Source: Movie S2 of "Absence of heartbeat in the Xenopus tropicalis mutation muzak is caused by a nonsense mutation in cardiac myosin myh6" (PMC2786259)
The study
The authors study a recessive mutation from a chemical mutagenesis screen, map it genetically, and test the role of a candidate gene, the cardiac myosin heavy chain gene myh6, in the embryonic heart. Tadpoles at these stages can live on oxygen that diffuses in passively.

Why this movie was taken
It belongs to the knockdown test of the candidate gene. Antisense morpholinos (12 ng in total) were injected into both cells of two-cell embryos. Two whole tadpoles are filmed together: control morpholino at the top, myh6 morpholino at the bottom. The paper used a translation-blocking and a splice-blocking myh6 morpholino; the caption does not say which one is shown. No fluorescent marker is described; colours are those of ordinary light microscopy. The view begins with both animals and is later at higher magnification. Stage, frame interval, playback speed and scale are not stated.

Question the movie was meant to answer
How do the heartbeat and outward appearance of a tadpole injected with myh6 morpholino compare with those of a control-injected tadpole?

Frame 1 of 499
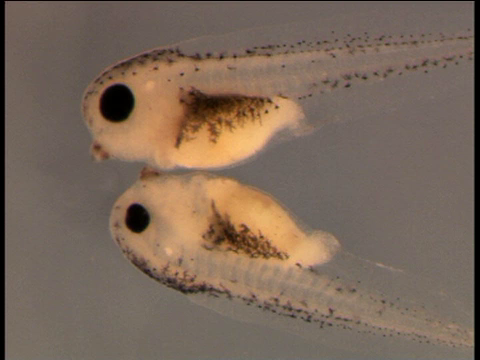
These are two young *Xenopus tropicalis* tadpoles lying belly to belly, control above and myh6 morphant below, so their hearts are close together. In each, the heart lies under the throat, between the cement gland and the yolk-filled gut. Normally, electrical excitation raises calcium in the cardiomyocytes, and myosin heads on the thick filaments then pull on actin, shortening the sarcomeres and driving blood through the gill arches and body. Myh6 is the main heavy chain of that motor in the early frog heart. The morpholino therefore tests whether the heart can contract without it, and because oxygen diffuses in passively, a tadpole should survive heart failure long enough to be examined.

Both animals have built a comparable body plan, with pigmented eyes, segmented trunk muscle, a tail and branching melanophores along the back and over the gut. The morphant has a visibly smaller eye and a sparser flank melanophore patch, which could reflect poor circulation, slight delay or morpholino toxicity; its tilt may add to the difference. The control has a faint reddish tint behind the head, possibly blood around the gills and heart, that I cannot make out in the morphant. A single frame cannot show whether either heart is beating.

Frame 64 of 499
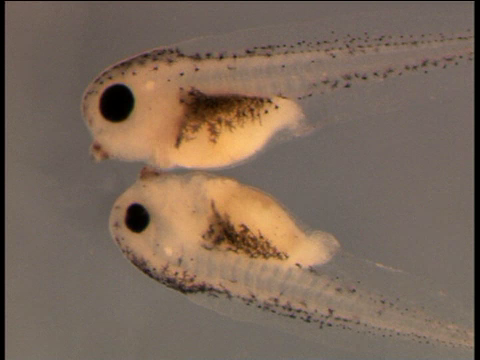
The control heart beats steadily from the start, completing four beats here. In the small bulge under its throat, just in front of the yolky gut, the tissue alternates between pale with a clear rim and fuller and pinker, once every 16 frames or so, while the gut edge and melanophores beside it stay still. A whole-body twitch would have moved those too, so the change belongs to the heart. The likely cause is the ventricle filling with red blood cells in diastole and emptying in systole as myosin-driven sarcomeres shorten. The unknown frame interval prevents conversion to beats per minute.

The morphant shows no comparable change in its corresponding throat region, which stays pale and fixed in outline. This fits a heart that cannot contract without Myh6, but weak beating could be hidden by its tilt, overlying tissue or this low magnification. Neither animal swims or twitches, so their trunk muscle is quiet, possibly because of anaesthetic.

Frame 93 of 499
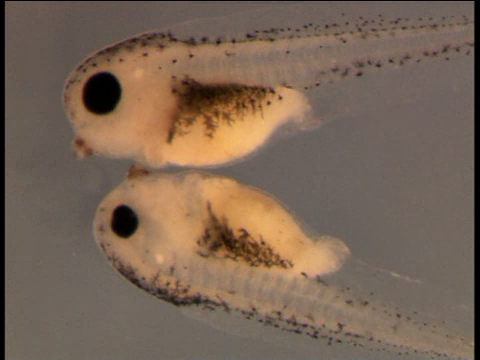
The control heart keeps beating at the same pace. Its ventricle region starts pale with a clear rim, becomes fuller and pinker, turns pale again about 16 frames later, refills, and is emptying at the end, while the neighbouring gut edge and melanophores show no matching pulse. That is one full beat and most of a second, as expected if cardiomyocytes contract together, relax and let blood back in. The clear rim is probably pericardial fluid, since it widens around the ventricle as the chamber shrinks. Such an even spacing suggests a regular pacemaker rather than sporadic twitches.

The morphant's throat shows no matching cycle through the same period. With a beating neighbour under the same conditions, an anaesthetic or cold bath alone is an unlikely explanation for its stillness, which strengthens the case for failed contraction, though its tilt could still hide a weak beat. Both animals enlarge together at the end because the magnification is increasing.

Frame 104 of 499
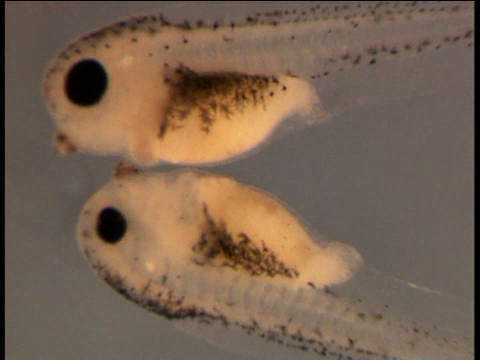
The control ventricle finishes emptying within the first three frames and then fills again. The bulge under its throat is palest at about frame 96, turns faintly pink by 98 to 100, and is fuller and pinker from 102 onward. This rise over roughly six frames fits cardiomyocytes relaxing as calcium falls and myosin heads release actin, so the returning blood can stretch the chamber. The previous pale state was at about frame 80, so the beat spacing is still 16 frames.

The morphant throat shows no matching flush or change of outline. The tissue between its cement gland and gut remains pale and somewhat translucent, without an obvious blood-filled chamber. That is consistent with little blood moving through the heart, and possibly with fluid around it, but this view cannot distinguish fluid from thin tissue. Both animals shift and enlarge together because the view is zooming, so that displacement is not swimming.

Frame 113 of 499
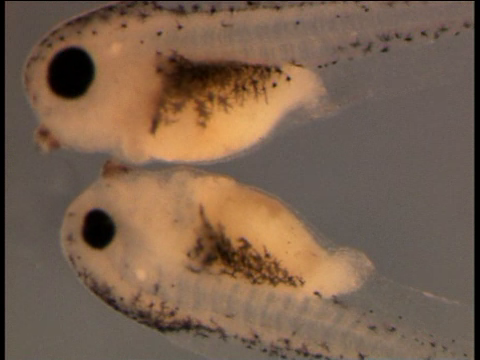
The control heart now makes the emptying stroke that completes the beat whose filling was seen just before. Its ventricle starts full and pink, stays so briefly, then fades over a few frames and ends pale behind a clear rim, while the gut edge and melanophores beside it hold their shape. The simplest reading is systole: calcium rises across the ventricle, myosin heads pull on actin together, and the shortening wall pushes red blood cells out toward the gill arches. From the previous pale state to this one is 16 frames, the same spacing as the earlier beats, though without a known frame interval it gives no beats per minute.

The morphant throat goes through this same stroke of its neighbour without any flush, fading or inward movement. A full beat sampled closely therefore passes with no visible pumping in the morphant, which makes missed sampling a poor explanation for its stillness. A very weak twitch, or contraction of a heart without blood, could still escape this view.

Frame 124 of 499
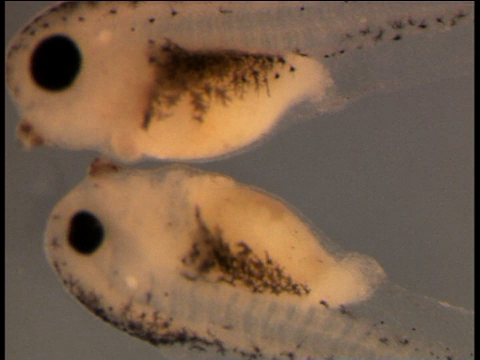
The control heart refills straight after its emptying stroke and then starts contracting again. Its ventricle is pale at first, flushes pink and fills the throat bulge within a few frames, stays full for about as long, then draws in to a smaller pink core behind a clear rim by the end. Cardiomyocytes that have let go of actin allow returning blood to stretch the chamber, and the next wave of excitation re-engages their myosin. This full state, centred near frame 120, follows the last by about 16 frames, so the rhythm stays regular.

The control also has a persistent reddish band just in front of its gut pigment, probably blood in the large veins returning to the heart. The morphant has no such band that I can see, and its throat again shows no filling or inward movement. Absent visible blood at both sites fits failed circulation, though poor blood formation could contribute.

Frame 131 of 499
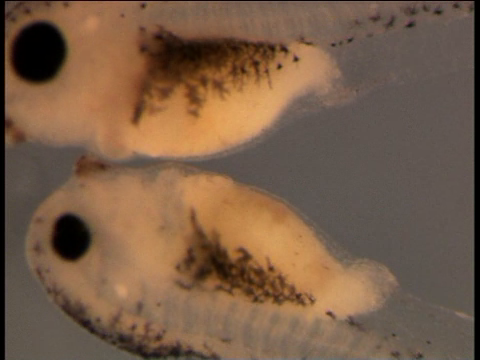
The control ventricle finishes the contraction that was starting and then begins to refill. Its pink core fades over the first few frames, leaving a pale bulge with a clear rim near frame 128, and a faint pink returns and deepens toward the end, although the gut edge and melanophores beside it keep their shape. This fits myosin heads completing their stroke, then releasing actin as calcium is pumped back into stores, so that venous blood can re-enter the slackening chamber. From the last pale state to this one is again about 16 frames, so the beat has kept an even spacing since the start.

The morphant throat, now more magnified, still shows no flush or inward movement. Its tissue in front of the gut stays pale and slightly translucent, so the enlargement has so far revealed no weak beat that the lower magnification was hiding.

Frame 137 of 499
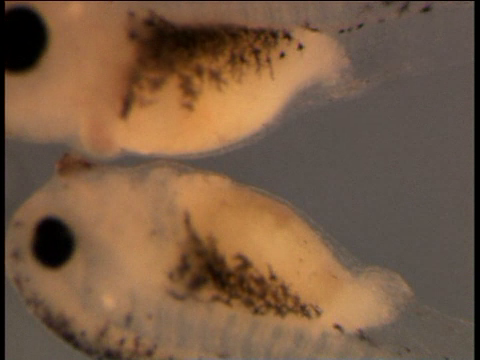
The control ventricle carries on with the refill that had just begun. The throat bulge is only faintly pink at first, then over about three frames becomes fuller and pinker, and it stays full for most of the remaining interval. This fits relaxed cardiomyocytes, their myosin heads off actin, letting venous blood stretch the chamber, with a short full phase before the next excitation. By the end the clear rim on the head side looks slightly wider around the pink core, which may be the first inward movement of the next contraction, but the change is too small to count as systole.

The morphant throat passes through the same filling phase without a flush or change of outline, although its heart region is larger in view and lies right beside the beating one. Blood is therefore not visibly entering its heart, which extends the evidence for absent pumping to another diastole. Both bodies stay still apart from the shared zoom.

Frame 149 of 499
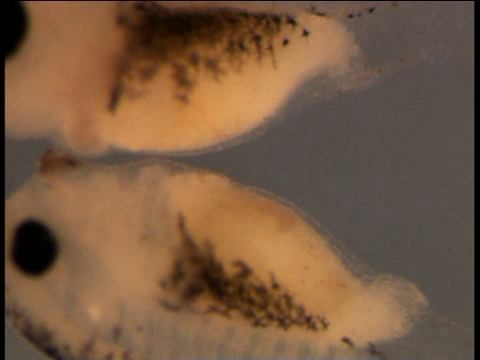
The control heart completes another contraction and refills, so the slight rim widening I hesitated over last time probably was the onset of systole. Its ventricle is still pink at first, fades to a pale bulge around frame 143 as the myosin-driven wall expels red blood cells, then turns pink again toward the end as the relaxed muscle lets venous blood back in. This pale state follows the last by 15 to 16 frames, so the beat remains regular. Emptying takes about six frames and refilling about as long, with a few frames at full stretch between.

The morphant's throat passes through this whole beat without a flush or inward movement. Its eye, cement gland and scattered pigment cells keep their relative positions apart from the zoom and drift, which argues against even a beat that tugs on surrounding tissue. A faint twitch deep in the throat remains possible.

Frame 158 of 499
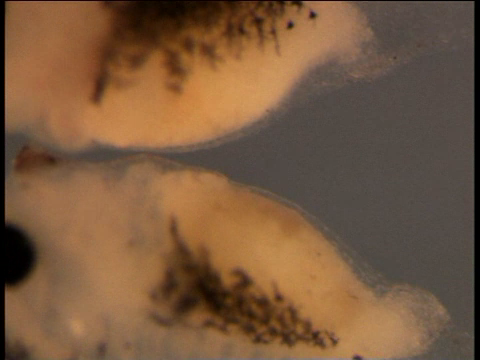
The control heart holds its filled state and then makes another emptying stroke. Its ventricle stays pink through the first half of the interval, then the pink fades and draws back from the edge of the throat bulge, leaving a pale chamber behind a clear rim by the end. This fits relaxed, blood-stretched cardiomyocytes being excited again, with myosin pulling the wall inward and expelling red blood cells. The chamber is now about as pale as in earlier beats, so systole is essentially complete, some 15 to 16 frames after the last one.

The morphant throat again shows no filling or inward movement. Its eye, cement gland and the greyish, translucent tissue in front of the gut drift together as the view shifts, with no pulse of their own. That grey zone keeps the same tone while its neighbour empties, so it is probably clear fluid or thin tissue rather than a chamber exchanging blood. This extends the evidence for absent pumping, but cannot show whether the heart muscle is still electrically active.

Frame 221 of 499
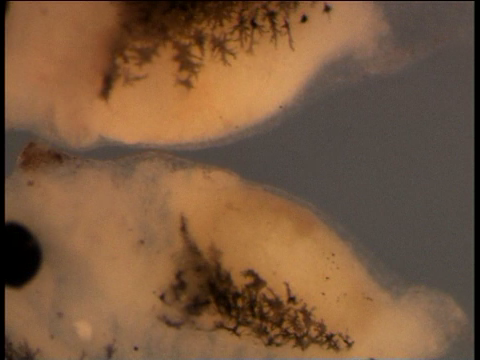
The control heart keeps pumping through this longer interval, filling and emptying about four times at an unchanged spacing of 16 frames. Its ventricle is full near frames 168, 184, 200 and 216 and pale behind a clear rim between them, ending pale or nearly so. The tissue just dorsal to it reddens slightly when the ventricle is pale and fades when the ventricle fills. That alternation is what an atrium would show if it collects venous blood during ventricular systole and passes it on in diastole, though its walls cannot be made out here.

The morphant throat shows no matching flush or inward movement, and the tissue in front of its gut keeps its pale grey tone. Its belly does carry a faint reddish-brown patch near the ventral edge that stays put while its neighbour's heart cycles. This could be blood cells left in the ventral blood island for want of flow, or simply gut colour; if it is blood, failed blood formation becomes a less likely reason for the pale heart.

Melanophore branches in both animals look crisper at the end because the focus moved to the skin, not because pigment dispersed.

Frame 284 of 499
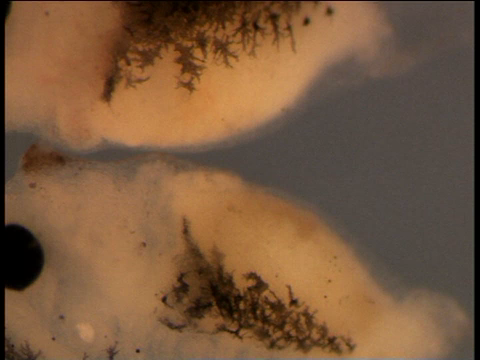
The control heart is still pumping: its ventricle is full near frames 232, 247, 263 and 279 and pale between them, ending in another emptying stroke behind its clear rim. Four fillings at 15 to 16 frame spacing show that the rhythm has not changed since the opening frames. The tissue dorsal to the ventricle again reddens as the ventricle pales, which supports alternating atrial and ventricular filling.

The morphant heart region now gets a cleaner test, because the zoom has stopped and the view barely drifts. The pale mound just under its ventral skin, between cement gland and gut, probably overlies or includes the heart, and it keeps its outline and tone while its neighbour cycles. Small pigment cells nearby hold their spacing too, so nothing visibly tugs on the tissue. This fits cardiomyocytes that cannot shorten without Myh6. Focus has moved from the ventral midline outline to the near flank, however, so a faint, deep twitch could be blurred out.

The morphant's reddish-brown belly patch stays in place, consistent with stagnant blood or gut colour.

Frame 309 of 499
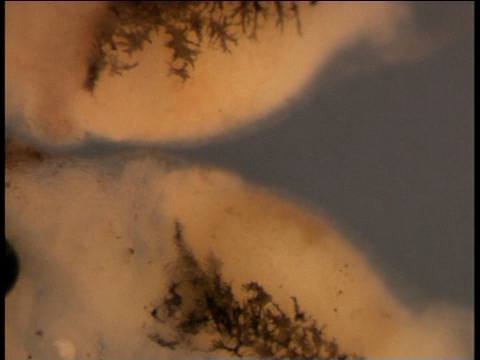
The control heart keeps cycling, completing about one and a half rounds here. Its ventricle starts nearly pale, fills and turns pink, empties to a pale bulge behind its clear rim near frame 302, then flushes again and ends full. Pale states at about 287 and 302 are 15 to 16 frames apart, so the beat spacing is unchanged. At the end a pinkish column joins the filled ventricle to the reddish zone in front of the gut pigment. It is probably blood in the atrium and inflow veins, which would feed the ventricle as its myosin releases actin and the wall slackens; the column reddens about three frames before the ventricle, in the order expected for inflow.

The morphant heart region shows no filling or inward movement. For most of the interval the view is still, and the pale mound, the translucent grey zone and the small pigment cells hold their places through the neighbour's beat; the later shift carries both animals together as the magnification rises again. This supports absent pumping, but not whether excitation or calcium release persists in the cardiomyocytes.

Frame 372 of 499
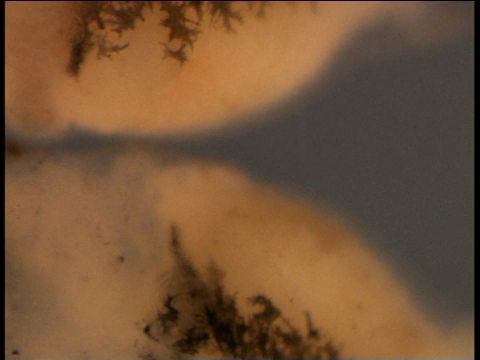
The control heart beats on without slowing, emptying four times, near frames 318, 334, 350 and 366, and refilling after each, so that it ends almost full and pink. The pale and pink states still recur every 16 frames beside a gut edge that does not pulse. The swing in blood colour is as large as before, even though the rising magnification pushes the head side of the heart out of view. Repeated ejection of this strength fits cardiomyocytes cycling their myosin normally.

The morphant heart region again shows no blood flush or inward movement at higher magnification. Its pale mound keeps its shape beneath a thin arch of ventral skin, with a translucent grey gap between them. The gap is probably fluid in or around the pericardial cavity, which could accumulate when the heart does not pump, though a normal cavity seen at an angle would look similar. The brownish belly patch also stays put. Focus softens over both animals by the end, so a fine twitch then could go unseen.

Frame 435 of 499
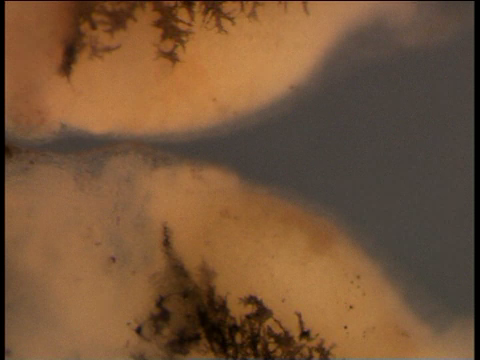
The control heart keeps cycling at the edge of the view. The tissue just in front of its gut pales near frames 382, 397, 413 and 429 and flushes pink after each, ending pink, which makes four more emptying strokes 16 frames apart. The heart is partly cut off, but the colour change in what remains is as strong as in the uncropped view, so there is no sign of weakening.

The morphant gives a good test here, because focus sharpens early and then holds, easing my last concern about blur. Its pale mound, the overlying skin and the nearby pigment specks keep their relative positions, with no flush or tug through these four beats of its neighbour. Any movement of the mound is less than about a tenth of the control heart's. This fits cardiomyocytes unable to shorten without Myh6, though a deep twitch that moved nothing near the surface could be missed.

The brownish patch along the morphant's belly stays fixed, and the control belly shows no equally distinct patch. That slightly favours uncirculated blood cells in the ventral blood island, but gut colour remains possible.

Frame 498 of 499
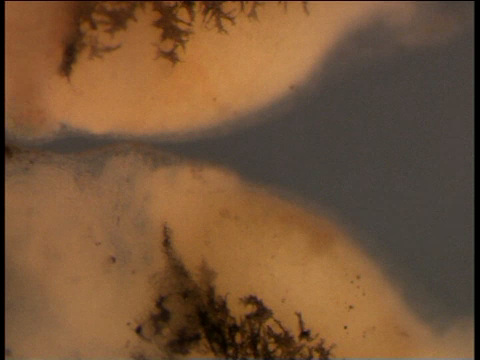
The control heart is still beating at the end of the movie. The tissue just in front of its gut is pink at first, pales near frames 445, 461, 477 and 493 with a full pink state between each, and is refilling at the end, while the gut edge and melanophores beside it do not move. These four emptying strokes keep the same 16-frame spacing as the opening beats, so blood repeatedly enters and leaves the chamber at an unchanged rhythm as myosin engages and releases actin.

The morphant heart region stays motionless with the view fixed and in focus. Its pale mound, overlying skin and translucent grey gap keep their outlines and tone, and the brownish belly patch stays put. No pumping has been visible at any magnification, which supports a need for Myh6 in cardiomyocyte shortening. Its otherwise recognisable body plan is consistent with passive oxygen supply; frog tadpoles with a non-beating heart survive for several days because oxygen diffuses through the skin (PMC7731788). One animal cannot exclude off-target morpholino effects, nor can this view show whether its heart muscle is still excited or assembles sarcomeres.

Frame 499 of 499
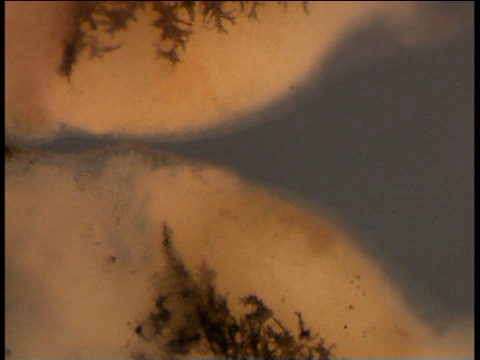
Neither heart visibly changes over this single frame. The control's tissue just in front of the gut stays pink, so its chamber or inflow veins hold blood late in the refill that followed the emptying stroke near frame 493. One frame is only about a sixteenth of a beat, so this stillness does not mean the control heart has paused, and any slight deepening of the pink within it is too small to call filling by itself.

The morphant's pale mound, the translucent gap under its ventral skin and the brownish belly patch are also unchanged. So brief an interval adds nothing to the evidence against pumping, which rests on the earlier stretches where the control visibly cycled and the morphant did not. The movie therefore ends with one blood-pumping heart and one with no visible beat, as expected if cardiomyocytes need Myh6 to shorten, though a rescue or independent mutant would be needed to exclude off-target morpholino effects.

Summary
A frog heart pumps when calcium lets cardiomyocyte myosin pull on actin, shortening the wall together; relaxation then lets venous blood refill the chamber. In the control tadpole this cycle runs through the whole movie, about 31 beats at a steady 16 frames each, from the first frames to the last. Its ventricle is pale and emptied behind a clear rim at frame 112, full by 120, emptied again at 128 and 143, and still emptying and refilling at 477 and 493. The swing in blood colour does not weaken, even when the heart is partly cut off late in the movie. If the file plays in real time at 30 frames per second this would be about 113 beats per minute, but the frame interval is not stated. The tissue dorsal to the ventricle reddens as the ventricle pales, probably the atrium and inflow veins filling in alternation with it.

The morphant formed a head, eyes, segmented trunk muscle, gut and melanophores, yet its heart region showed no blood flush or inward movement at any magnification. Passive oxygen uptake through the skin can explain survival without circulation (PMC7731788).

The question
The control heart beat regularly and moved blood, whereas the myh6 morphant showed no visible heartbeat. The steadiest comparison is frames 385 to 499, when the view is fixed: the control heart cycles about seven times, while any movement of the morphant's heart region is less than a tenth as large. Frames 1 to 80 and 257 to 300 agree. In outward appearance (frame 1), the morphant has a broadly normal body plan, but a smaller eye, sparser flank pigment and no visible red blood behind the head. The movie answers clearly for visible pumping, and only partly for complete arrest, since a deep or bloodless twitch could escape detection. One animal cannot establish how general this is, or exclude off-target effects, but the paper's companion movie of the muz mutant also shows a heart without contraction beside a beating sibling.

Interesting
First, the morphant has a reddish-brown ventral belly patch (frames 309 and 499) with no equally distinct match in the control. The muz mutant in the companion movie has a similar, larger orange-brown belly patch that its beating sibling lacks. Blood cells stranded in the ventral blood island without flow would explain both. Confidence is moderate, because gut colour or an uneven yolk mass is possible; haemoglobin staining or globin in situ hybridisation would tell.

Second, a translucent gap lies between the morphant's ventral skin and the pale mound (frames 309 and 499). It may be fluid accumulating around an unbeating heart; other frog tadpoles without a heartbeat develop cardiac oedema (PMC2919470, PMC7390403). Confidence is low to moderate, because its tilt could expose a normal cavity; sections and ventral views of several siblings would test this.

Third, the morphant's eye is about 70% of the control's diameter (frame 1). In the companion movie the muz mutant's eye is only about 10% smaller than its sibling's. Lost heartbeat alone may therefore not account for the whole difference, and delay, tilt or morpholino toxicity could add to it, though stage and viewing angle differ between the movies. Stage-matched mutants, myh6 rescue and heart-arrested embryos made another way would separate these.

